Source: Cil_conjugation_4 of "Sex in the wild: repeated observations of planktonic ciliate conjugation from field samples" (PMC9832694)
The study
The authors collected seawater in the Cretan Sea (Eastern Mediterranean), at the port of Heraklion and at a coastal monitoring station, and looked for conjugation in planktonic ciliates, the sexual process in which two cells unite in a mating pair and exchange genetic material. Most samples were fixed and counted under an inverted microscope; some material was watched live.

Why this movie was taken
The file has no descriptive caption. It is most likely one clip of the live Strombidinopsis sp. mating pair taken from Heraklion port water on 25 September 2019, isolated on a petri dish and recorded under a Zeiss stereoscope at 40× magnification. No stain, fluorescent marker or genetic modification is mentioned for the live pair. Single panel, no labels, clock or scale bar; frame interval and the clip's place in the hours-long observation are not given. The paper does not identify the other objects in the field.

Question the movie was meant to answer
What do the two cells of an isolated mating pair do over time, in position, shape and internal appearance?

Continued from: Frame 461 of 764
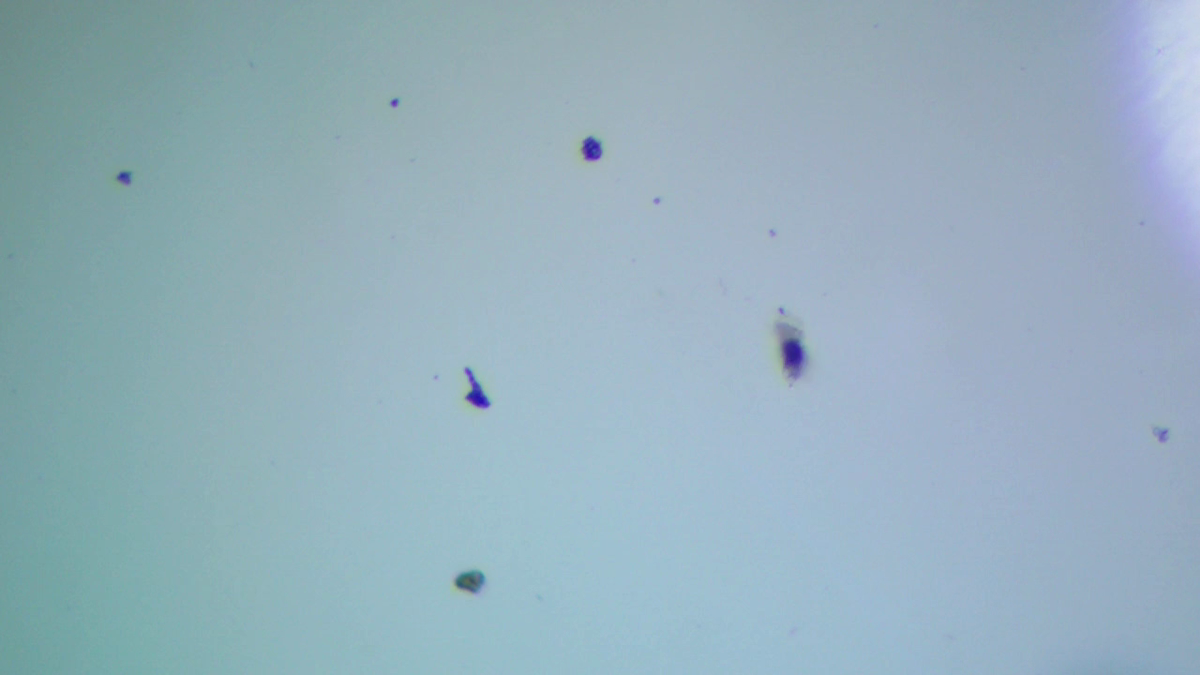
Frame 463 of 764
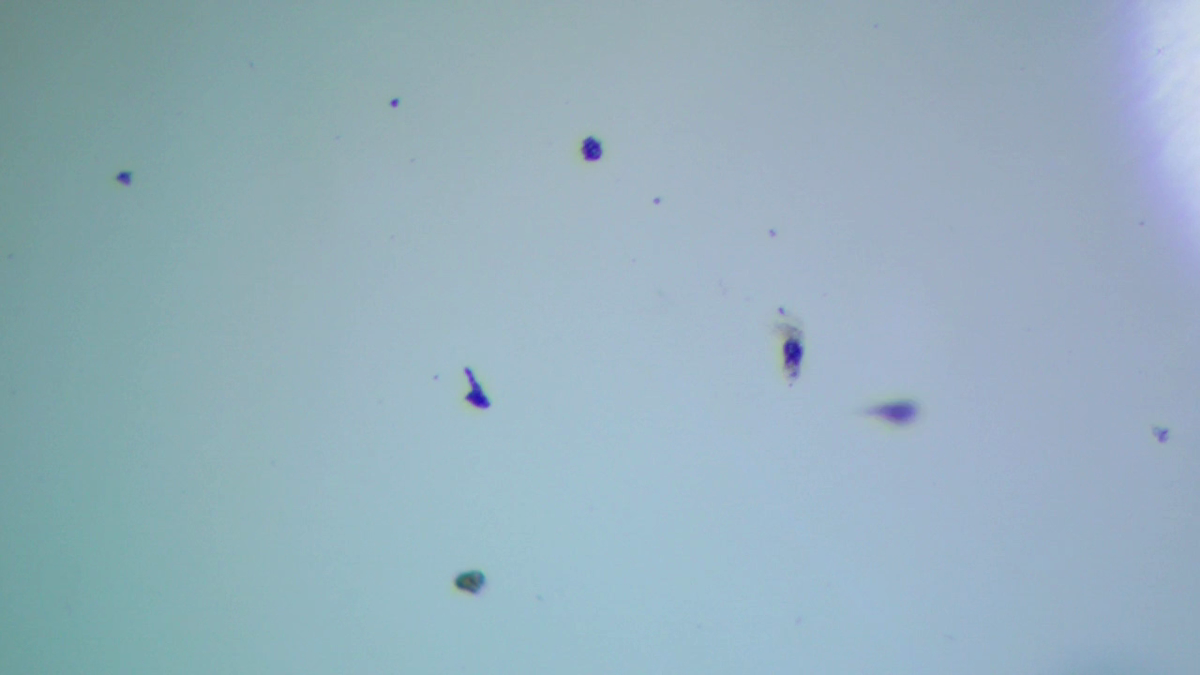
The tapered cell has broken free and is swimming off, so the contact that survived all the bending gives way within two frames. A free cell of matching shape now lies just under two body lengths from the elongated partner, and the dense mass left behind is slimmer and mottled again, as expected once the overlapping cell is gone. The departing cell's wide end points away and its narrow tip trails toward the partner. This fits a choreotrich drawn forward by its anterior membranelles, probably at full thrust once released; blur may reflect speed or a different focal plane. The preceding fold was probably the final turn before release, perhaps already release itself.

The partner stays put, with ragged, pale material at the former joint. On one side this has the same pattern in the same place as before the cells parted, so it is probably mucus or debris that was already there and not cytoplasm torn out by the separation.

The split could be completed conjugation, premature rupture or loss of a loose contact; without visible nuclei, exchange remains undecided. The partner's long, steady rolling while its companion swung freely is easier to square with a loose or loosened contact than with a broad fused junction such as the one bearing over a hundred pores in Tetrahymena pairs (PMC12029339).

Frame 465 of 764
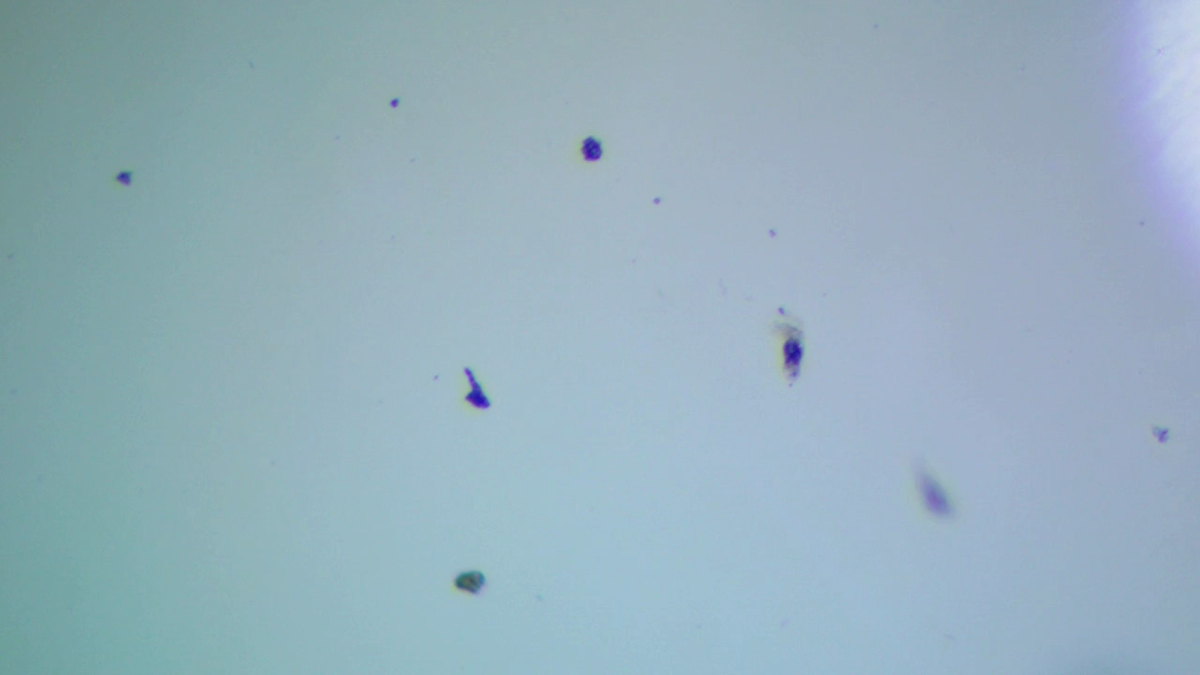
The freed cell keeps swimming under its own power and has already steered onto a new course. Within two frames it moves nearly one and a half body lengths and turns roughly 60 degrees, still with its wide end leading and its narrow tip trailing. That is how a choreotrich pulled by its anterior membranelles should move, and such vigorous swimming supports ciliary thrust as the drive behind the earlier swings. It also suggests that separation did not badly injure this cell. The turn could be a change in ciliary beating or part of a curved, helical path; its softer, paler outline suggests that it is also leaving the focal plane.

No strand is visible between the two bodies. The partner stays put, and the ragged material at its end keeps its shape, so actively beating membranelles are less likely there than mucus or debris, though two frames are a short test. The partner had been rolling steadily, so it is probably a live cell that is stuck; damage is not excluded, and whether mating was completed remains open.

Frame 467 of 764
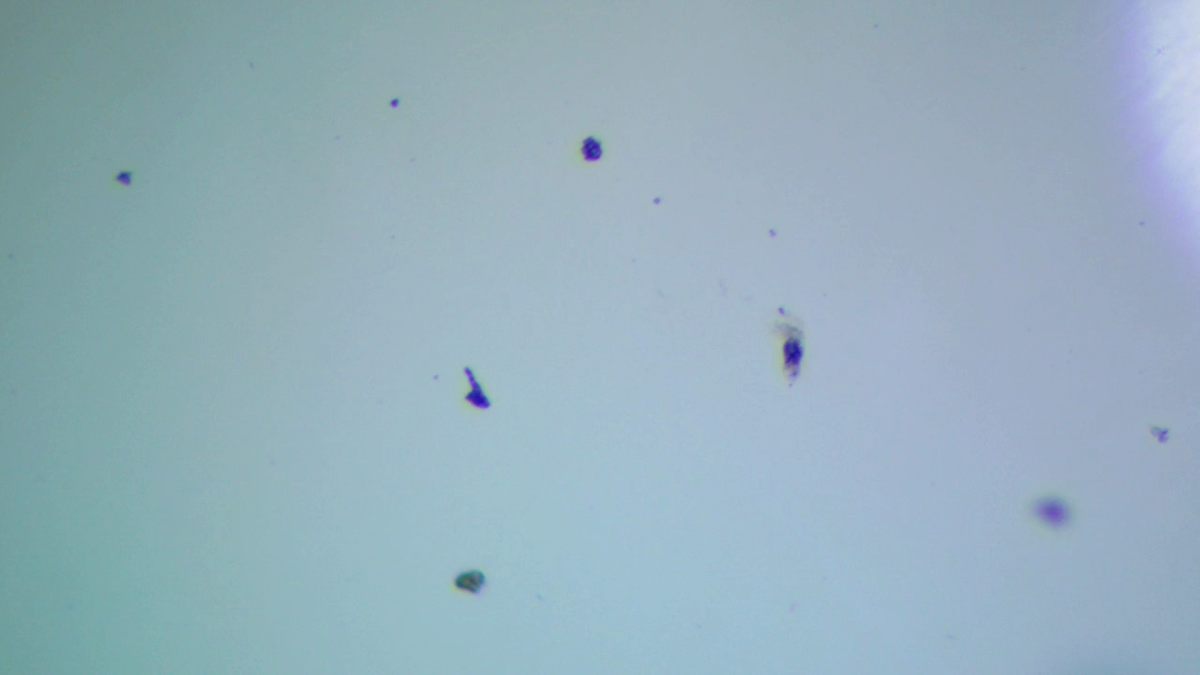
The freed cell is in sustained swimming and still changing course, so its departure is not just recoil from the broken contact. It travels nearly two body lengths in two frames, farther than in the previous step, and its axis swings by roughly 45 degrees, back toward its first heading. Its shorter, rounder and blurred outline is best explained by the cone tilting along the line of sight as it swims above or below the focal plane. Contraction is possible, but less likely alongside the turn. Turning first one way and then the other, with a change of depth, is what a helical path looks like from the side. Ciliates commonly swim this way (PMC8531007), although this track is still too short to show a helix.

The former partner stays where it was, and the ragged material at its end is unchanged. At the slow rate at which this cell has been rolling, about one turn per 115 frames, two frames would turn it by only a few degrees, so its apparent quiet says little. It neither shows that the freed cell drove the earlier rolling nor that the remaining body is injured or dead.

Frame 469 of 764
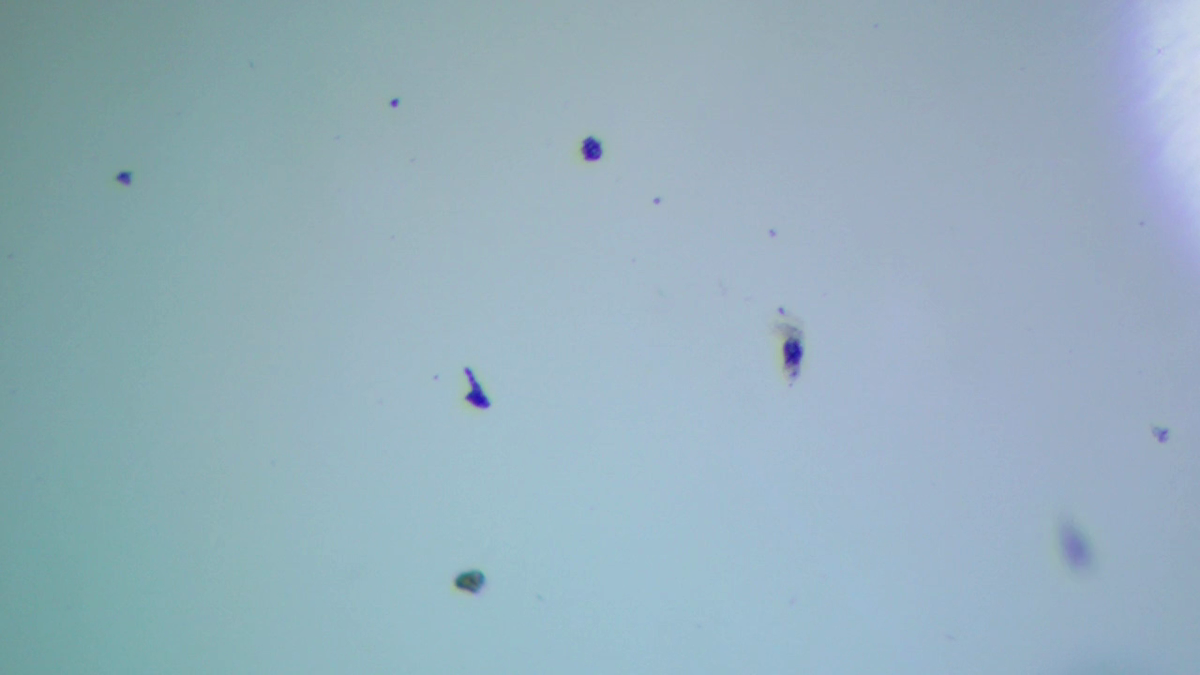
The freed cell is still swimming under ciliary power, and it is moving further out of the focal plane. Its outline is paler and softer, and it now covers less than one body length across the field, compared with nearly two in the previous step. Part of its motion has probably gone into climbing or diving, although real slowing during a turn would look the same. Its axis has swung about 50 degrees back again, almost to the course it held two steps ago.

The cell lengthens again along its direction of travel, with a fuller leading end and a faint, tapering rear. This return from a rounded outline within two frames supports my view that the rounding was mostly tilt and not contraction, though motion blur may add some length. Turning and tilting alternately one way and then back fits a spiralling path better than random tumbling, but a full helix is still not shown.

The former partner and the ragged material at its end show no visible change. That is expected of a cell that rolls only a few degrees in this time, so its condition has to be judged over a longer stretch.

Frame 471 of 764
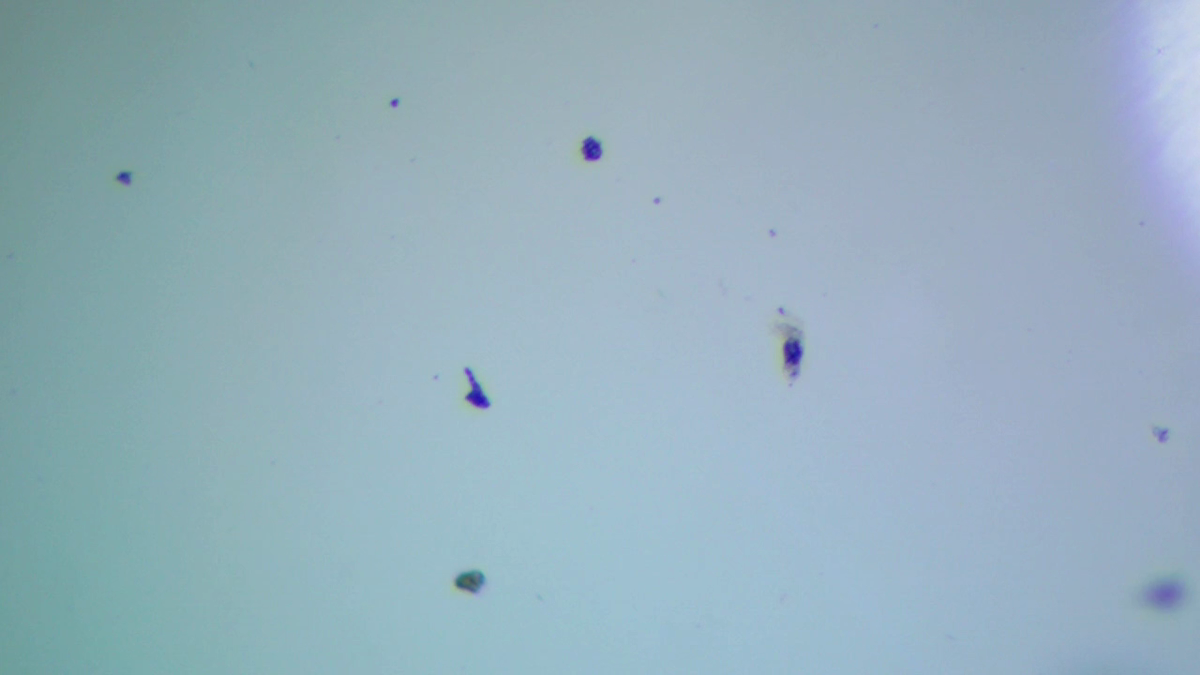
The freed cell is still swimming strongly and has made another sharp turn, so the short step in my last note was not a lasting loss of thrust. It covers about one and a half body lengths in two frames, and its long axis swings by roughly 70 degrees, with the fuller end apparently still leading and a faint taper behind. The slow step was probably part of this turn, or movement spent partly in depth. Changes in membranelle beating could steer it this way.

The outline is again shorter and rounder, though still blurred. Since release the turns have alternated in direction, and long pale views have alternated with shorter, darker ones. Such a regular zigzag with changing depth suits a cone following a spiralling path better than erratic turning, though so few positions cannot settle it.

The former partner, its ragged end and the nearby speck show no visible change, as expected over so short a time for a slowly rolling, held cell. This cannot tell sticking from injury, nor whether mating was completed.

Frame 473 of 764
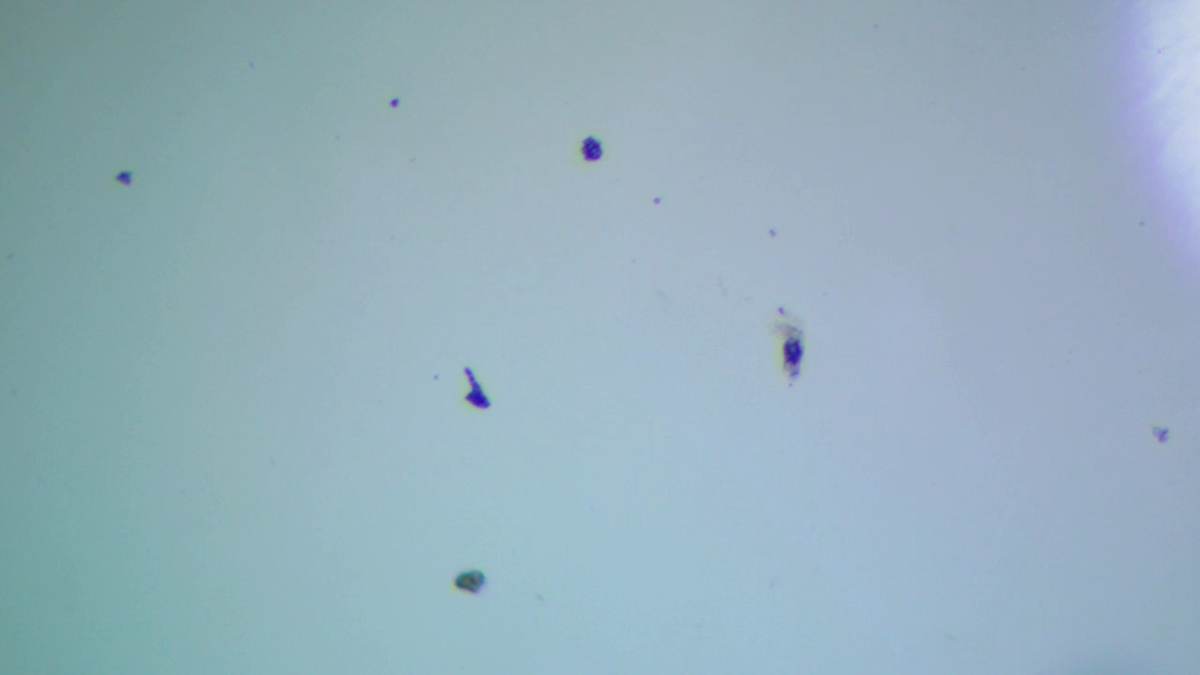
The freed cell has almost certainly swum out of view. It was last seen within about a body length of the edge of the field and is gone two frames later. At its recent pace of roughly three-quarters of a body length per frame, ordinary swimming driven by the membranelles would carry it out in that time. A dive further out of focus may have helped hide it. Lysis is unlikely, since no fragments or spilled contents remain where it was. It therefore stayed vigorous for as long as it could be followed, but its later fate, including any nuclear reorganisation after mating, is now beyond this record unless it returns.

The former partner stays in place with its ragged end unchanged. The mottling of its dense contents and the dark patch in its clear end look slightly different. The step is small, but it is about what a cell rolling slowly in place would show, and it continues the gradual change seen since the partners parted.

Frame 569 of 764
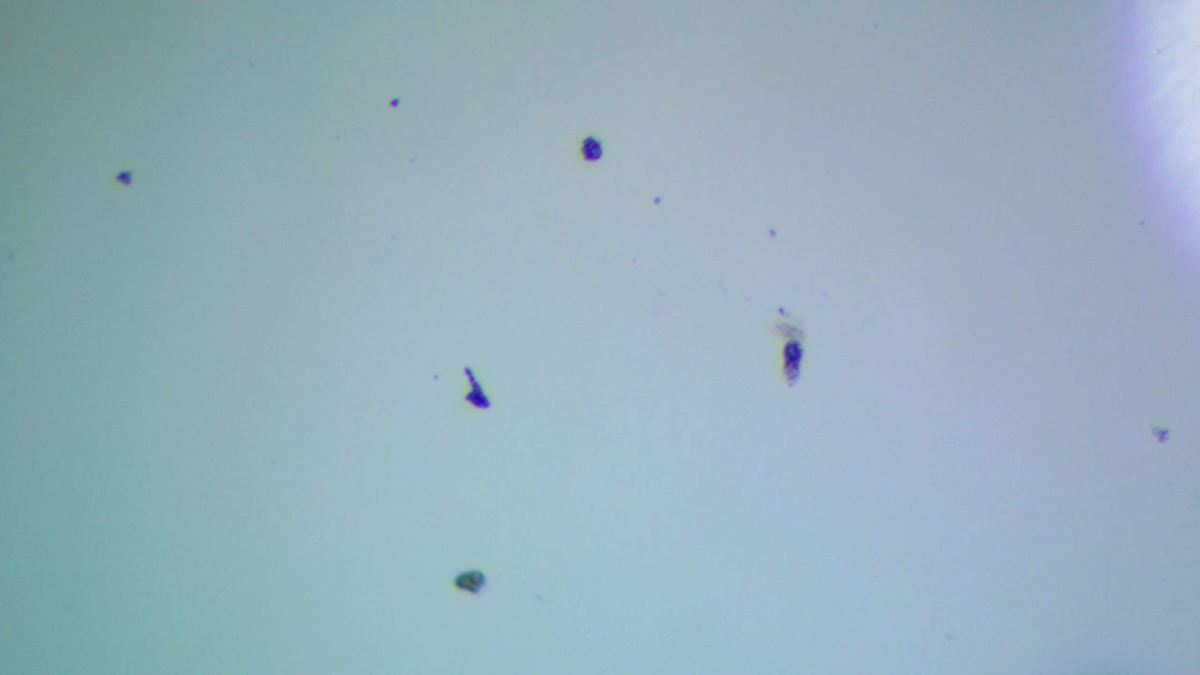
The remaining cell is alive and goes on rolling in place with no partner to push it. Granules in its clear end sweep across the body's width and back, while pale spots in the dense contents come and go in step. Its own cilia therefore probably drive the roll, which suggests that this cell also supplied its earlier rolling beside the partner. Slow cytoplasmic movement could add to the changing pattern.

The cell also shifts. Within the first half of the interval its whole dense body slides backward along its own axis by about one-seventh of its length, without clearly shortening, and it stays there. Its clear end now reaches down to the speck, which does not move. The speck is therefore not simply carried along with the body; it may be debris, or the foot of a posterior tether stuck to the dish.

The slide leaves a pale gap between the smooth, rounded wide end and the ragged material, which neither moves nor flickers. The material is thus mucus or debris, not this cell's membranelles, and it was there before the split. The clean border argues against a gross tear at separation, but says nothing about nuclear exchange.

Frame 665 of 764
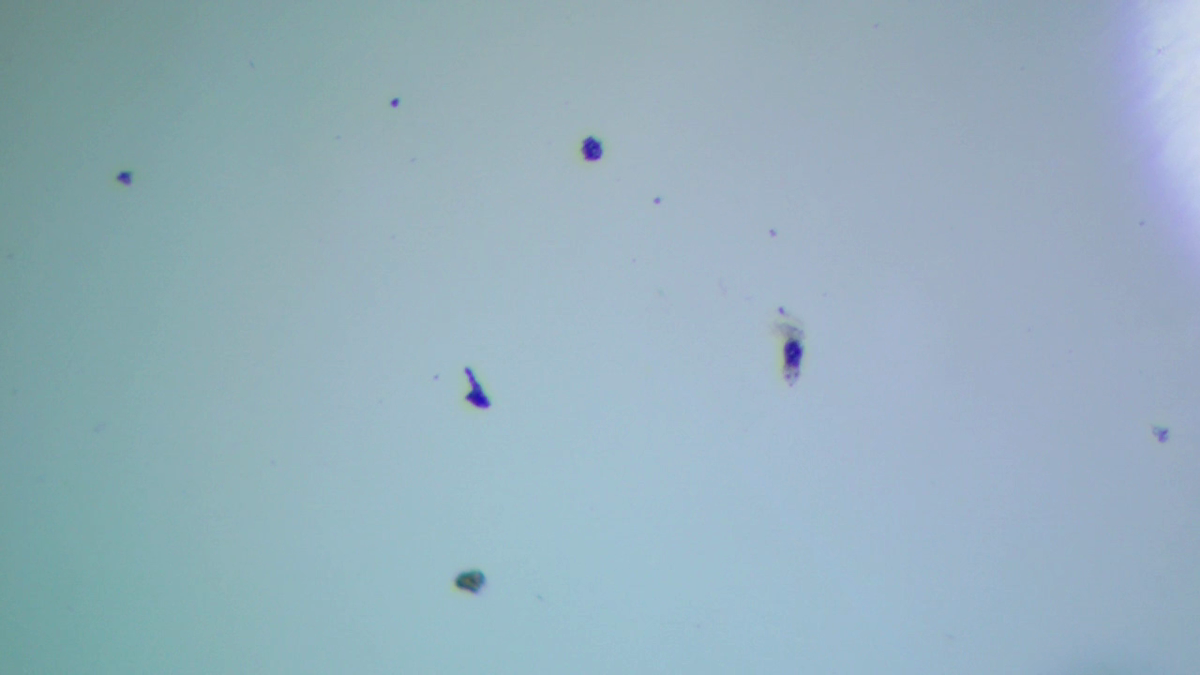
The remaining cell is still alive and rolling about its long axis while held in place. Its pale inner spot gives way to streaks and then to a nearly solid dense mass, and views from the previous interval come back in the same order about 104 frames later. Ordered recurrence in both the dense and the clear parts fits one-way rolling, not breakdown of the contents. The turn is about a tenth quicker than the 116 or so frames it took beside its partner, perhaps because there is less drag. Its cilia probably drive the turning, without enough net thrust to free it.

The dense body also creeps forward again by about a tenth of its length, which nearly closes the pale gap to the ragged material. The earlier gap was thus a shift of the whole cell. The tapered tip does not follow: it stays at the speck while the clear part lengthens a little, as it would if held there, so a posterior tether is now more plausible.

The dense contents end more sharply, leaving a clear posterior part with a few separate dark granules, perhaps small vacuoles or food remains. The outline shows no swelling or lysis, the ragged material stays fixed, and the former partner does not reappear.

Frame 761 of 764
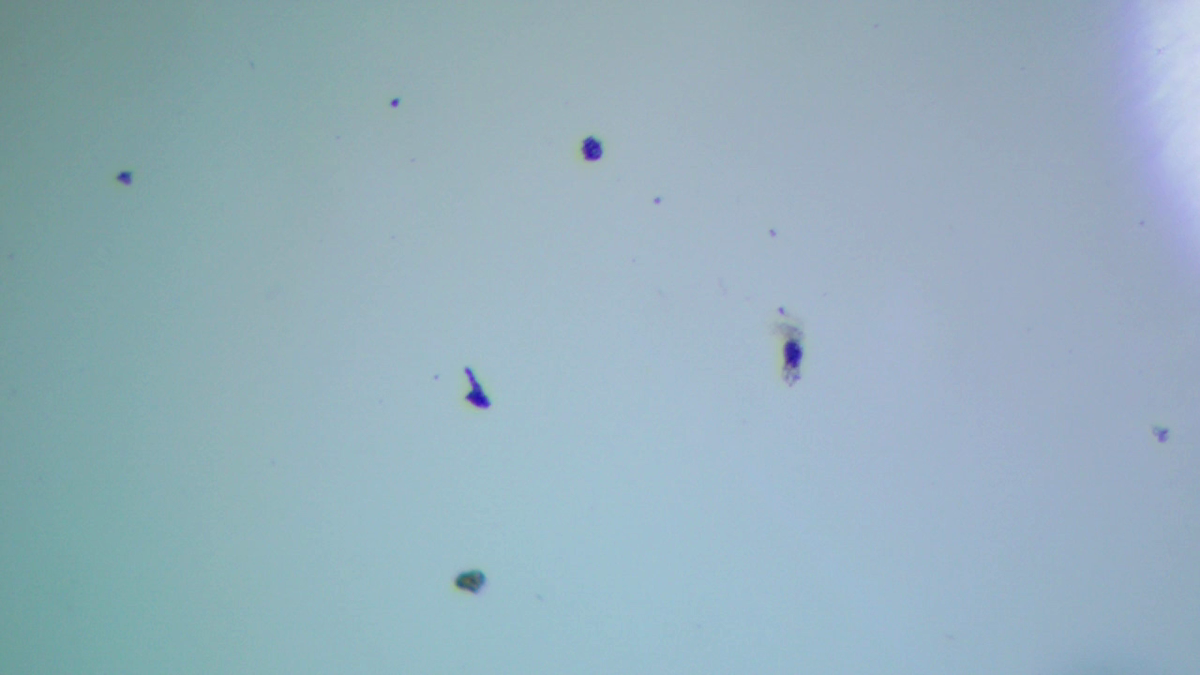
The remaining cell keeps rolling in place and never swims away, so it is active but still held as the film nears its end. Its dense cytoplasm passes from a spotted view through streaked and nearly solid ones, shows pale streaks again, and ends as a compact mass narrowing toward the rear. Several of these repeat views from about 105 frames earlier in the same order, so the roll has kept its rate and direction; streaming or slight contraction could still add to the changes.

The dense body slips backward slightly once more, reopening the pale gap for a while, and then moves forward again. Its tip stays near the speck throughout. A cell pulling gently against a posterior hold would shuttle like this.

The clear posterior part changes too: its separate granules give way to a mesh of fine streaks around pale patches, with one granule carried out to the margin. That suggests thin, vacuolated cytoplasm seen from different sides. There is no visible swelling or leakage.

The ragged material at the wide end does not move with the cell, as expected of mucus or debris. The partner does not return and the two do not re-pair. The film therefore shows separation, but not whether nuclei were exchanged beforehand.

